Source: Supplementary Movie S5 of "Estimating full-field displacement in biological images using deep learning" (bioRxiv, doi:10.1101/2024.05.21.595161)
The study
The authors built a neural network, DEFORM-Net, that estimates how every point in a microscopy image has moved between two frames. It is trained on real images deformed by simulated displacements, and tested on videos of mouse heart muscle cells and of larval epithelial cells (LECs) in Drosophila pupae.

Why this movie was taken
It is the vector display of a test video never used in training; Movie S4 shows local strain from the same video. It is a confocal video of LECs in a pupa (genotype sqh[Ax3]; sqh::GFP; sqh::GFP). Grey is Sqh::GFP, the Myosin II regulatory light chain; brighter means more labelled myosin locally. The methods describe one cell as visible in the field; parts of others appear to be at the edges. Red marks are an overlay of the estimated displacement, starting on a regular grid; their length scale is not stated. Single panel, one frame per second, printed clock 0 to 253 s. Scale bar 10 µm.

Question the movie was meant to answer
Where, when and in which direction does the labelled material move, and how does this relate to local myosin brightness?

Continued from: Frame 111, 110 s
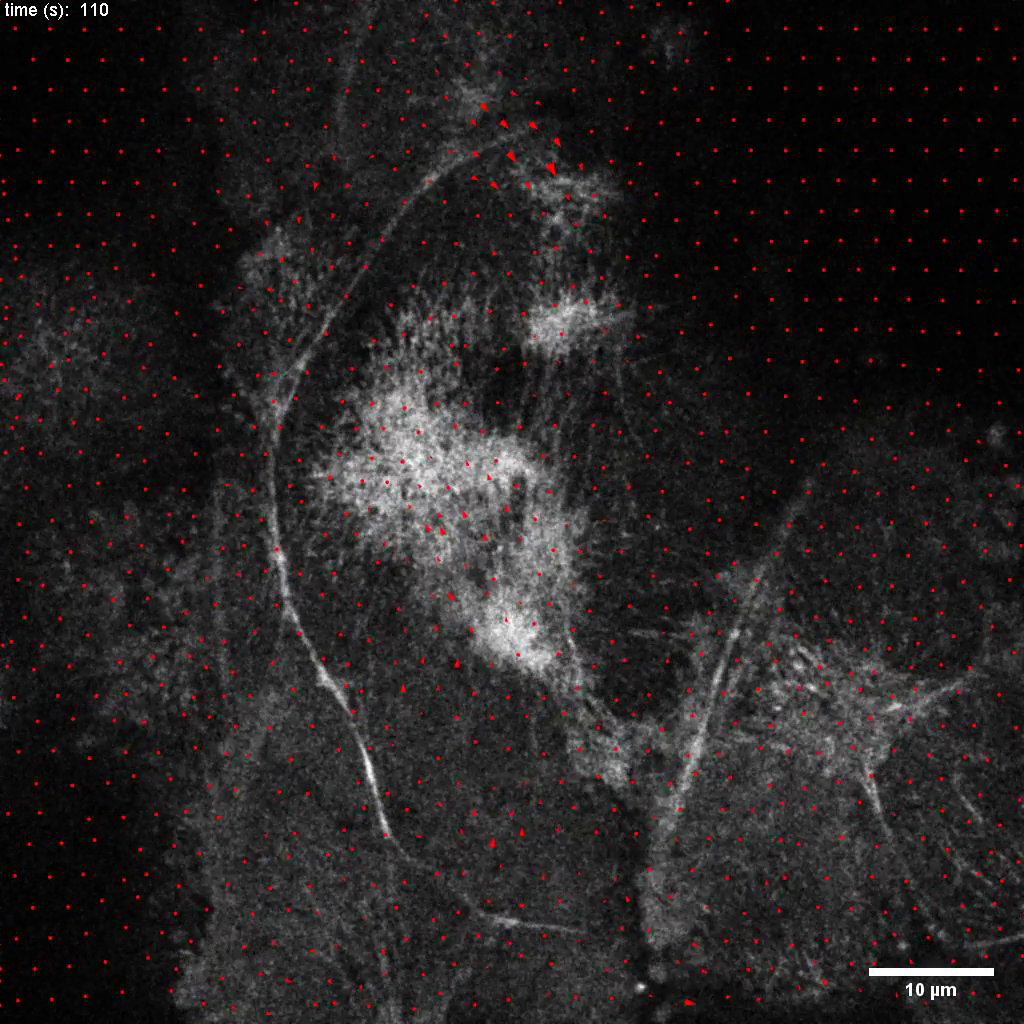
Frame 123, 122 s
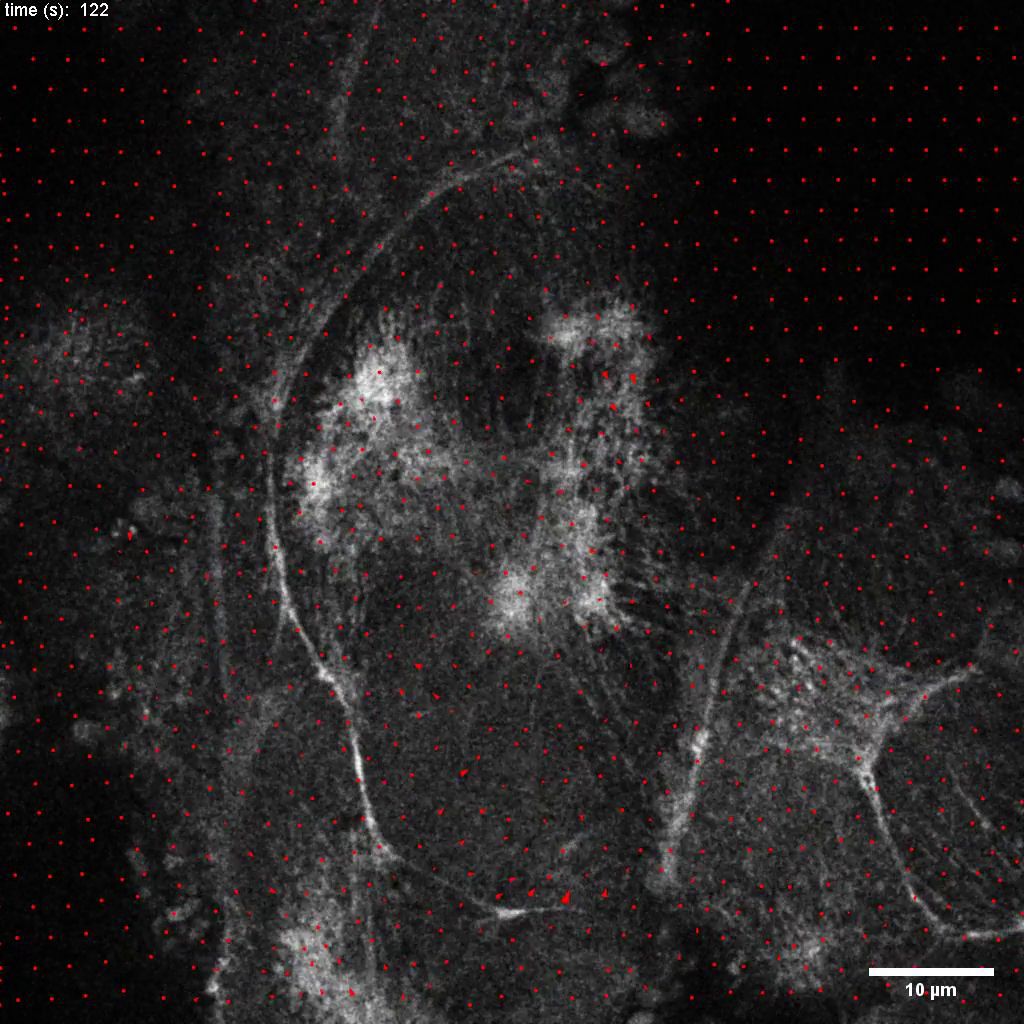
The central cell's third pulse is breaking up. Between about 116 and 122 s its middle faded with little estimated displacement, leaving two foci facing the cable and a separate far-end fragment. Local disassembly probably dominates, although some network may have drawn toward the cable-side foci.

The far-end fragment behaves differently. Its tail toward the corner disperses as its bright focus shifts roughly 2 µm into the cell, with displacement strongest on the focus itself around 114 to 116 s, so bright myosin is again moving. It then develops a second focus with filaments fanning toward the adjoining cell.

Meanwhile the origin patch widens, and by 120 to 122 s filamentous meshwork fills the gap between it and the far-end fragment, away from the cable. This suggests renewed assembly along a new path, perhaps driven by Rho, and the authors' strain display shows compression there while the cable side relaxes. The patch at the first end has faded, while a neighbour near the cable's far end assembles a new meshwork, again out of phase.

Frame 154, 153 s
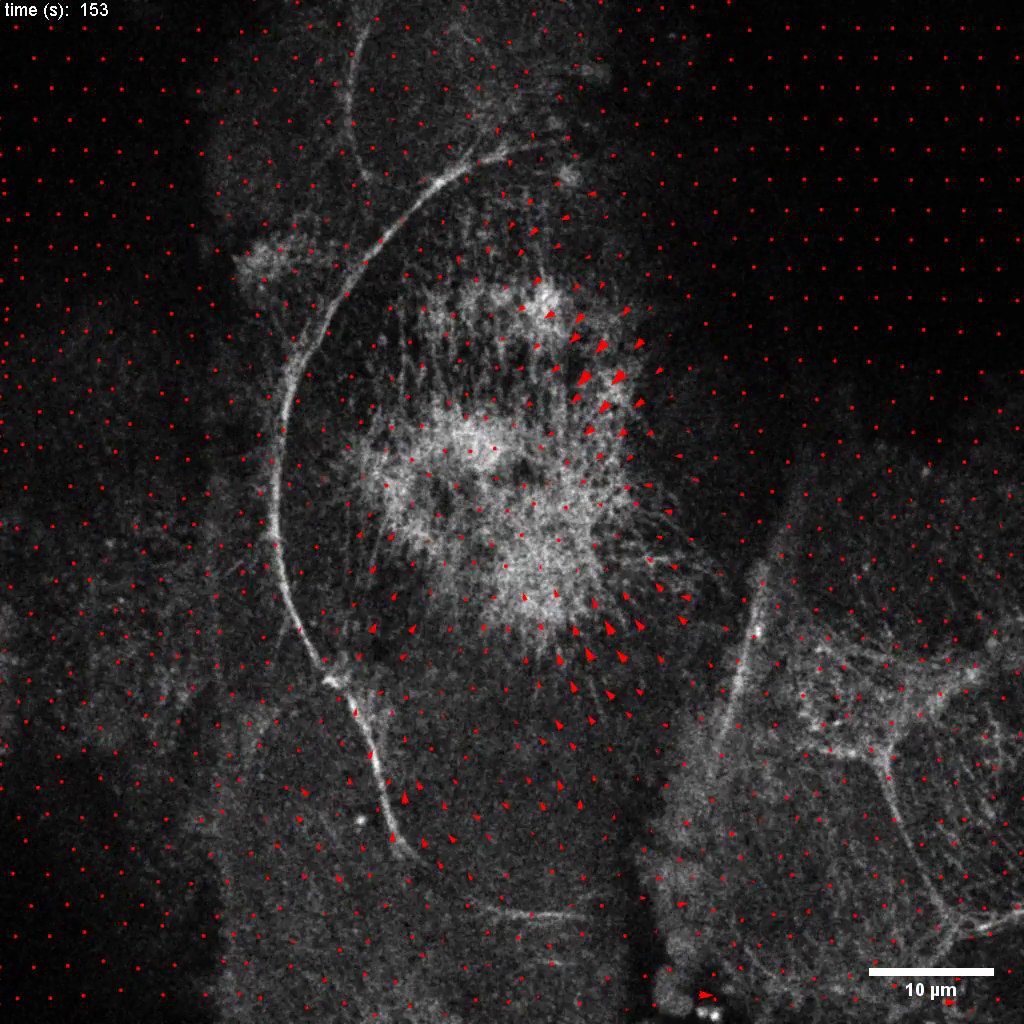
The central cell has emptied its medial network of dense myosin and launched a fourth pulse. The third pulse's cable-side foci outlasted most other patches, but by about 132 s only a small one remained against the cable. By 138 s the cell held mainly fine filaments. Little motion accompanied this loss, again favouring disassembly. The meshwork that had refilled the flank away from the cable was short-lived.

A focus returned at the first end, where all three earlier pulses had assembled myosin, by 138 to 143 s, and a second appeared mid-cell by 143 s. Within ten seconds, meshwork filled in around the mid-cell focus, with filaments linking it to the first. Separate starts again suggest distributed Rho activation, and the repeated site perhaps retains primed regulators.

By 148 to 153 s displacement points inward mainly along the dim far-end margin and the flank away from the cable, while the bright core barely moves. The large vectors in the opposite neighbour near 144 s are separate, because the whole tissue jerked between 138 and 144 s. Meshworks beyond both ends fade meanwhile, again out of phase.

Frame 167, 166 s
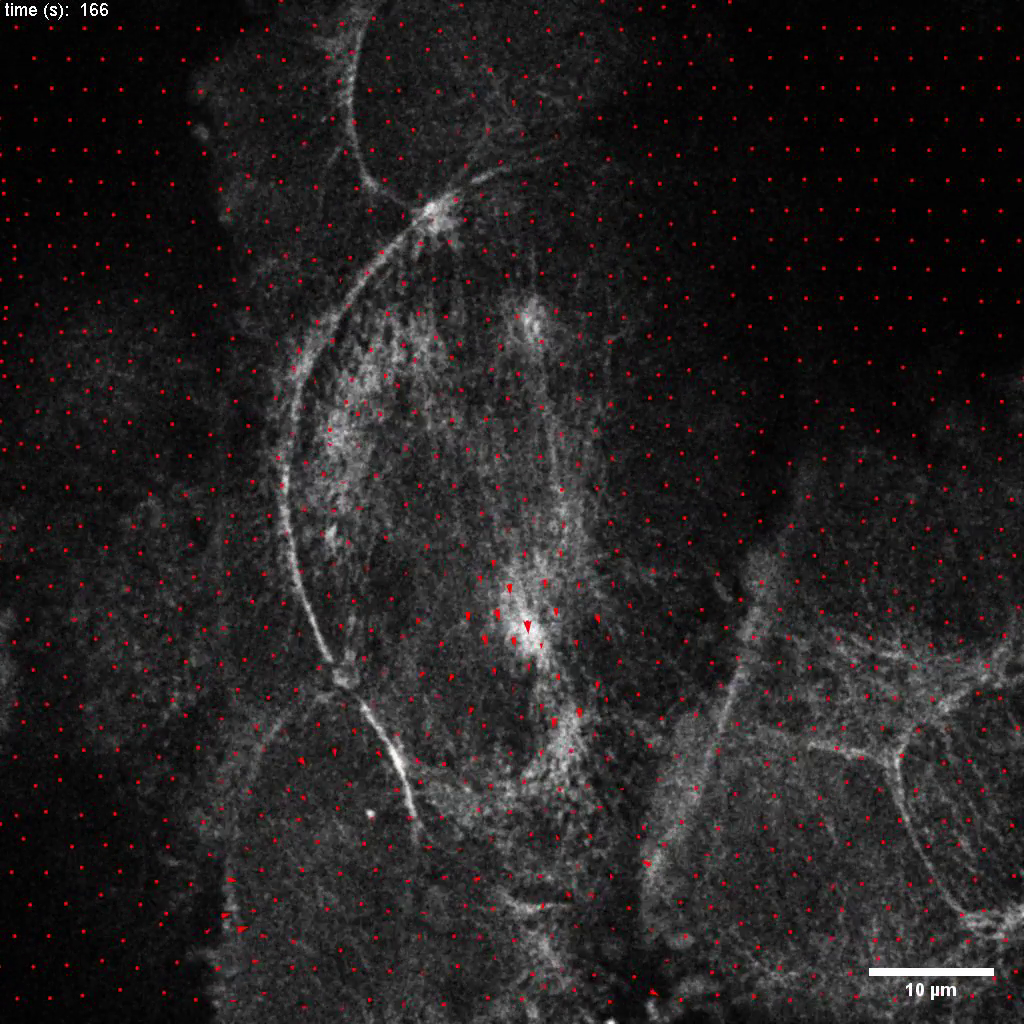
The central cell's fourth pulse has peaked and is breaking apart. Inward flow at its margins ended by about 157 s, while the core was still bright and filamentous. From 160 s the middle of the network emptied with little estimated motion, again favouring local disassembly. The cable-facing side did the opposite: myosin beside the cable has brightened since about 152 s, while the cable bowed inward by 1 to 2 µm, so activity is moving toward that border. The patch near the first end persists at the repeatedly used site.

The brightest remaining focus behaves differently: between about 158 and 166 s it moves roughly 2 µm toward the far end, with displacement strongest on the focus itself by 166 s. A tail of meshwork appeared ahead of it from about 160 s and curved along that end by 166 s, before much motion there. Myosin was therefore probably recruited first, perhaps by spreading Rho activity, and the new network may now be pulling the focus. Myosin also gathers just beyond the far-end border, so the neighbour there is activating alongside this cell's far end.

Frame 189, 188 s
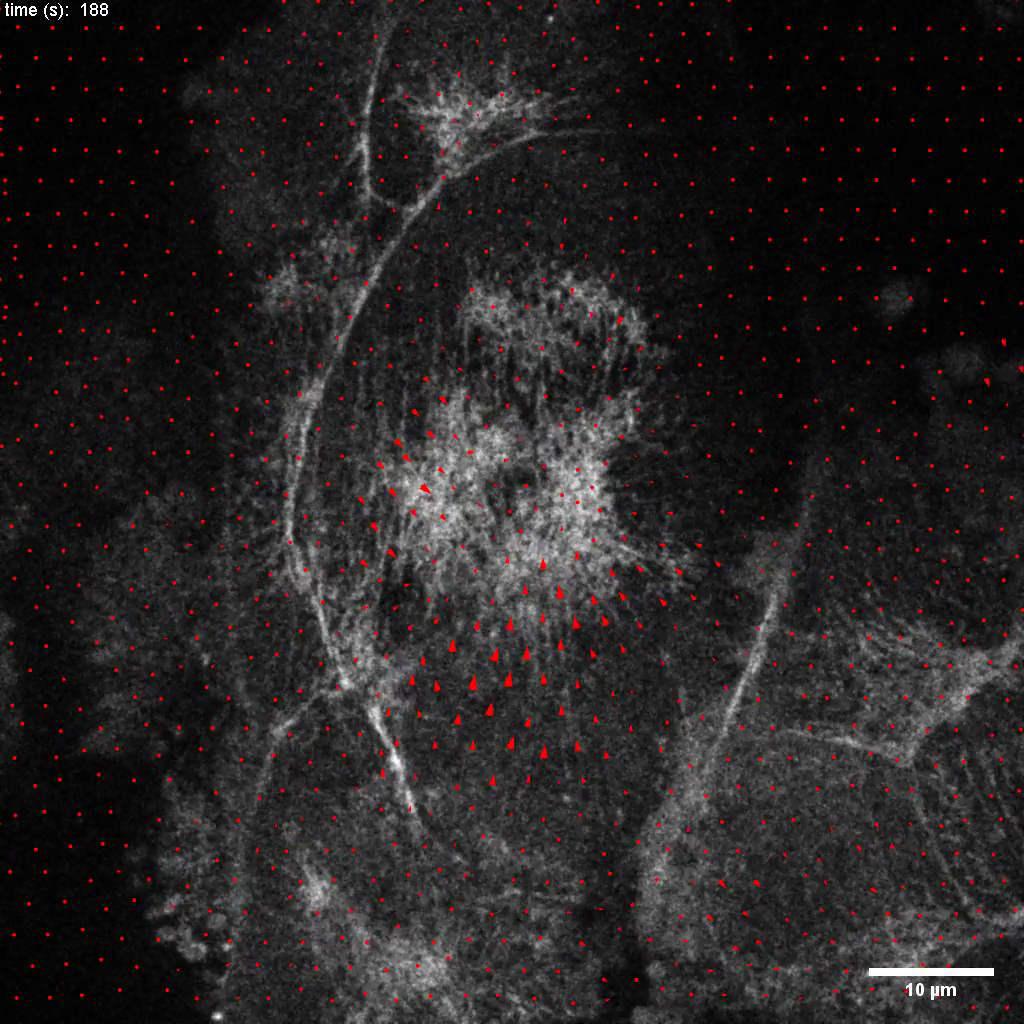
The central cell has launched a fifth medial pulse, about 40 s after the fourth. The fourth's moving focus faded by 173 s, while myosin thickened along the far-end border and then lay mainly in the neighbour beyond. The cable-facing patch kept brightening until about 173 s and stayed bright to 178 s, so the fourth pulse ended last beside the cable.

By 181 s foci stood near the cable and across the cell, and meshwork joined them by 188 s, suggesting distributed recruitment, perhaps through Rho; the cable-facing patch may have seeded one. A broad arc also returned at the first-end site.

From 181 s displacement is strongest in dim far-end cytoplasm, pointing mostly toward the foci. By 188 s the mass's cable-side edge also moves inward while its interior barely moves, again fitting pull on passive surroundings.

The neighbour beyond the first end assembles myosin as their shared border shifts 2 to 3 µm toward it, probably pulled. The far-end neighbour's meshwork now lies farther from the shared border and is only starting to wane.

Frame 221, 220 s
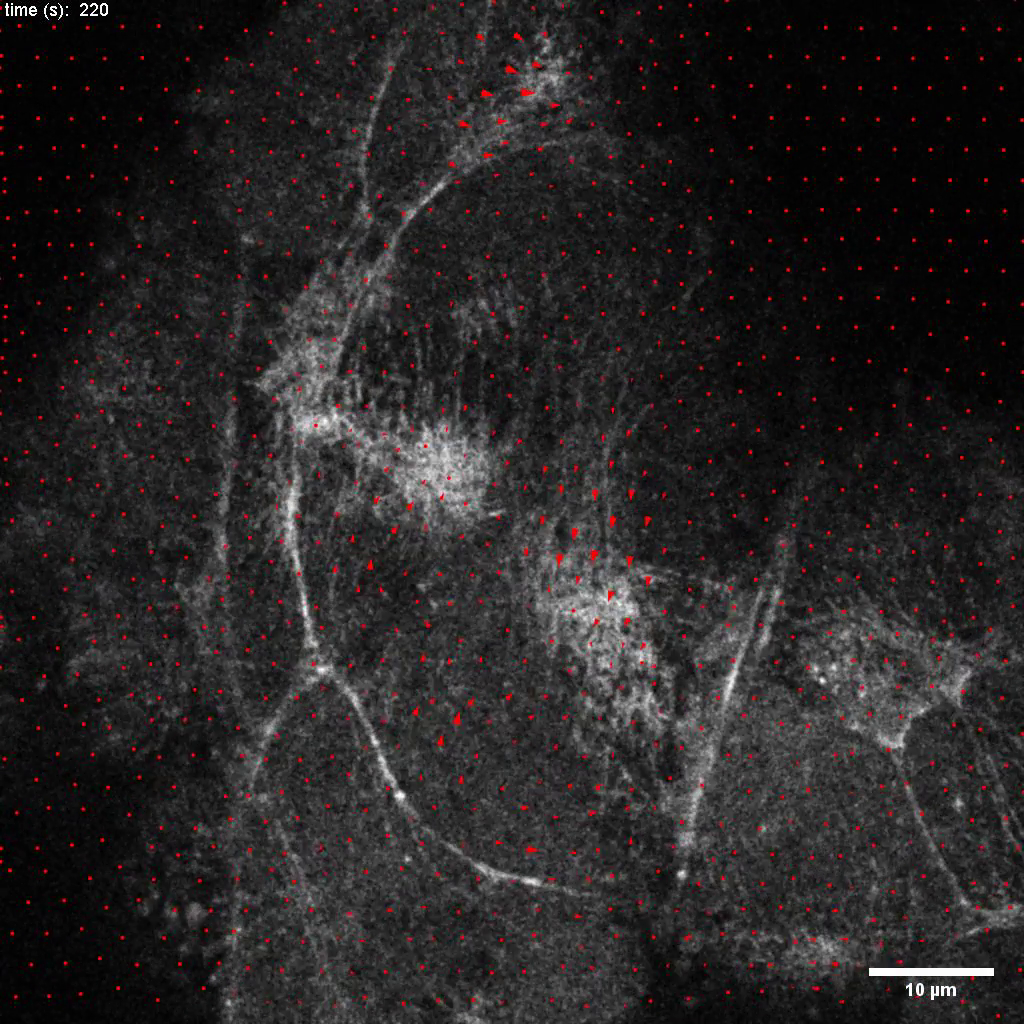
The central cell has ended its fifth pulse and launched a sixth, beside its borders this time. By 193 s the fifth pulse's meshwork had joined the arc, and by 199 s its cable-facing half had emptied, leaving a narrow band along the flank away from the cable. Both edges of this band shifted about 2 µm away from the cable between 196 and 204 s, so some bright network probably moved. The burst of vectors on it at 199 s is poor evidence, however: similar vectors cover the cable and neighbouring cells, because the whole tissue jerked sideways from 194 to 198 s. The band faded through 209 s with little motion, again favouring disassembly.

From 204 s a new patch grew against the cable and extended inward, ending in a dense focus by 220 s. A second meshwork arose near the adjoining cell by 215 s. These separate sites suggest local recruitment, perhaps Rho-driven and seeded by junctional regulators. The first focus is almost still, while displacement converges on the second from dim network and along its margin. Myosin also gathers across the cable beside the first patch, so this neighbour now activates in step rather than out of phase.

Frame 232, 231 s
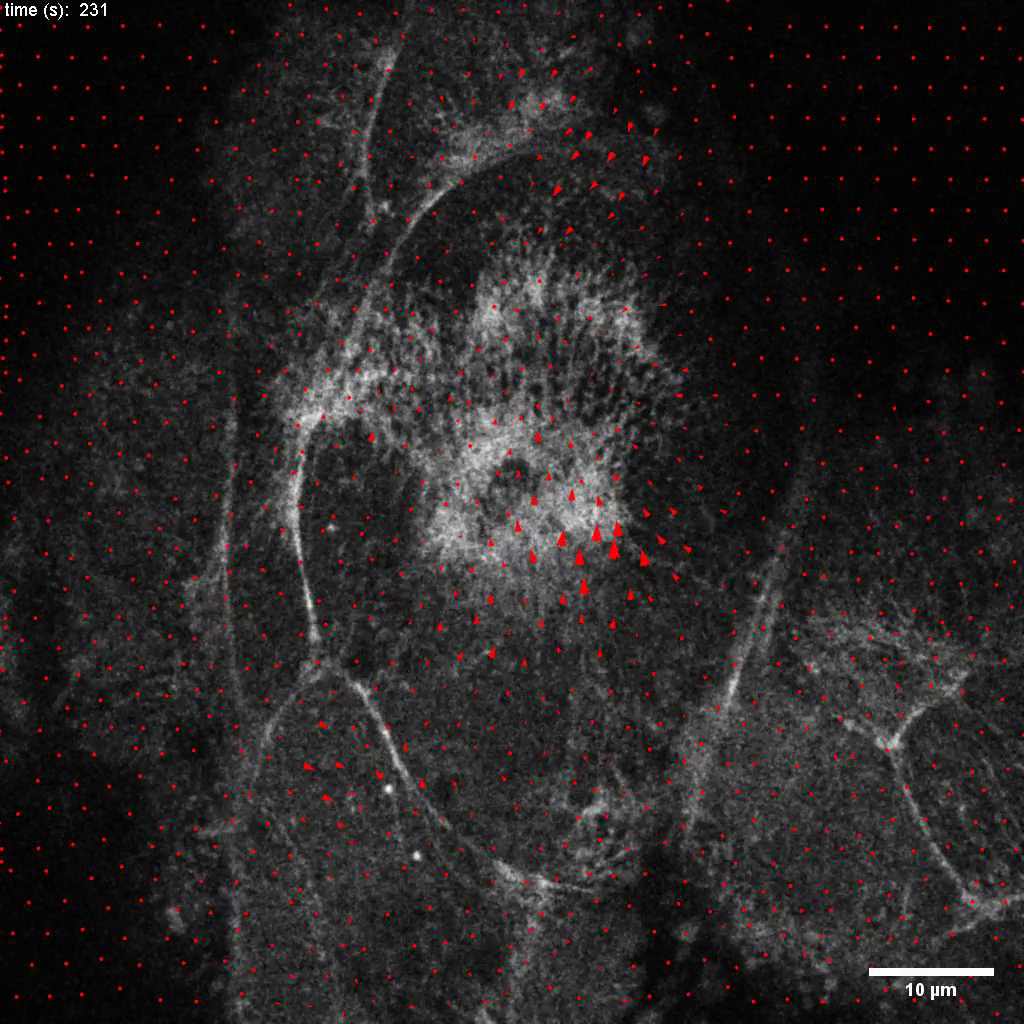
The central cell has merged the sixth pulse's two foci into one widely spread medial network, although its dense area is smaller than in the first, fourth and fifth pulses. Until about 226 s the second focus extended toward the cable-side one as its tail separated and shrank at the far-end corner. By 229 s they met around a small myosin-poor gap. From about 224 s filamentous meshwork also filled in toward the first end, between the cable patch and a faint patch at the repeatedly used site. It showed little displacement, so recruitment, probably Rho-driven, explains that spread better than transport.

Flow works on the far-end side. Displacement was strongest around 224 to 227 s in dim cytoplasm, then moved onto the bright trailing edge by 229 to 231 s. That edge advanced about 5 µm toward the first end, so pulling on passive surroundings gave way to condensation of the myosin network itself. Dim material at the first end now also points inward.

The neighbour's myosin across the cable has faded, so its synchrony was brief. The adjoining cell's bundles are loosening.

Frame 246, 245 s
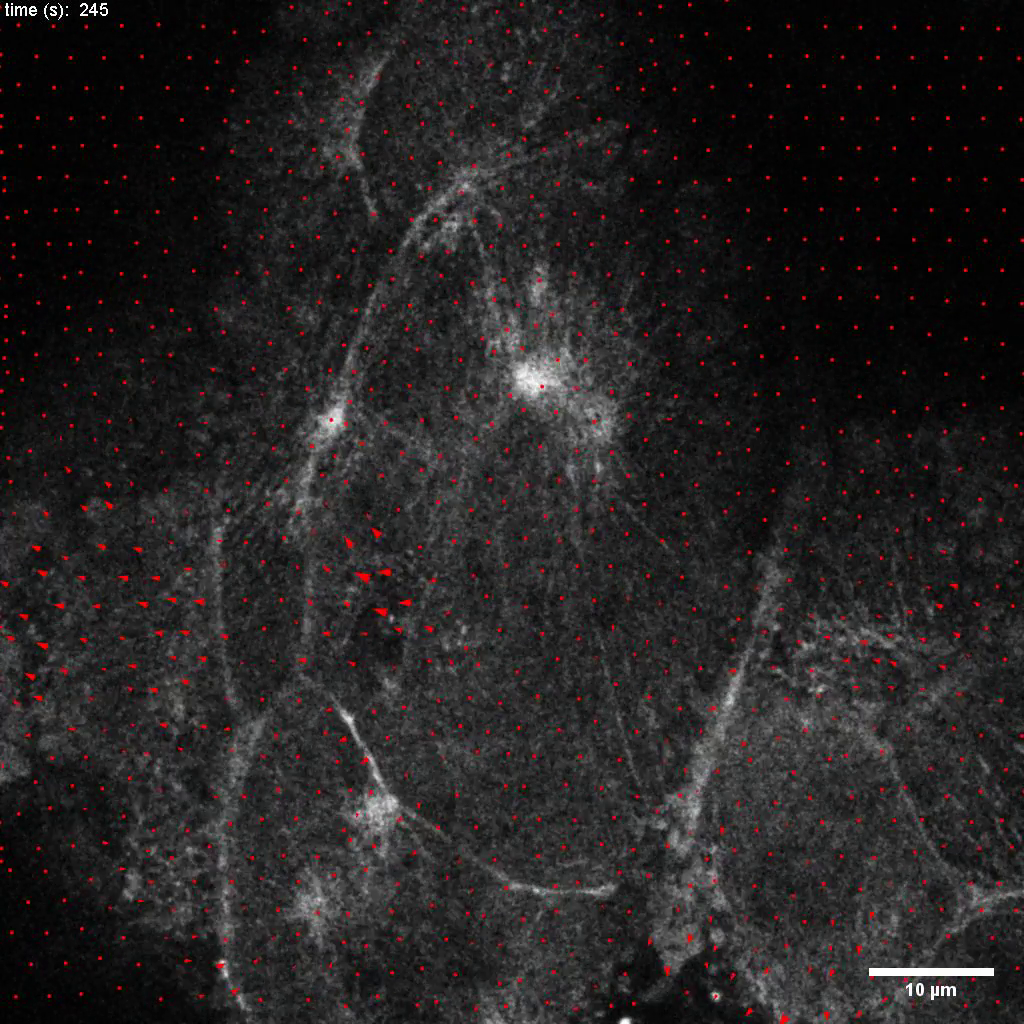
The central cell's sixth pulse has condensed one-sidedly and collapsed. From 231 to 240 s its far-end edge swept roughly 6 µm toward the first end, while the opposite edge of the bright mass stayed nearly fixed, probably anchored or under balanced tension. Displacement was strongest on that bright trailing edge and in the dim network behind it, where fine filaments now stretch toward the far end, as if aligned by the pull. Thus flow mainly compacted this side. After about 241 s motion nearly stopped yet the network kept fading to one small focus, suggesting local disassembly ends the pulse.

The merger with the cable patch was brief: the link thinned by 236 s, one fragment faded behind, and the patch shrank to a spot on the cable, which has bowed inward there.

Beyond the far end, a neighbour built foci from about 236 s as the shared border shifted 2 to 3 µm toward it, again out of phase. Dim material flanking that stretch of the cable moved toward the neighbour's focus at 239 to 242 s, so motion again appears without bright myosin, on ground being pulled. The scattered larger vectors at 244 to 245 s are less trustworthy, because the whole tissue was jerking sideways from about 242 s.

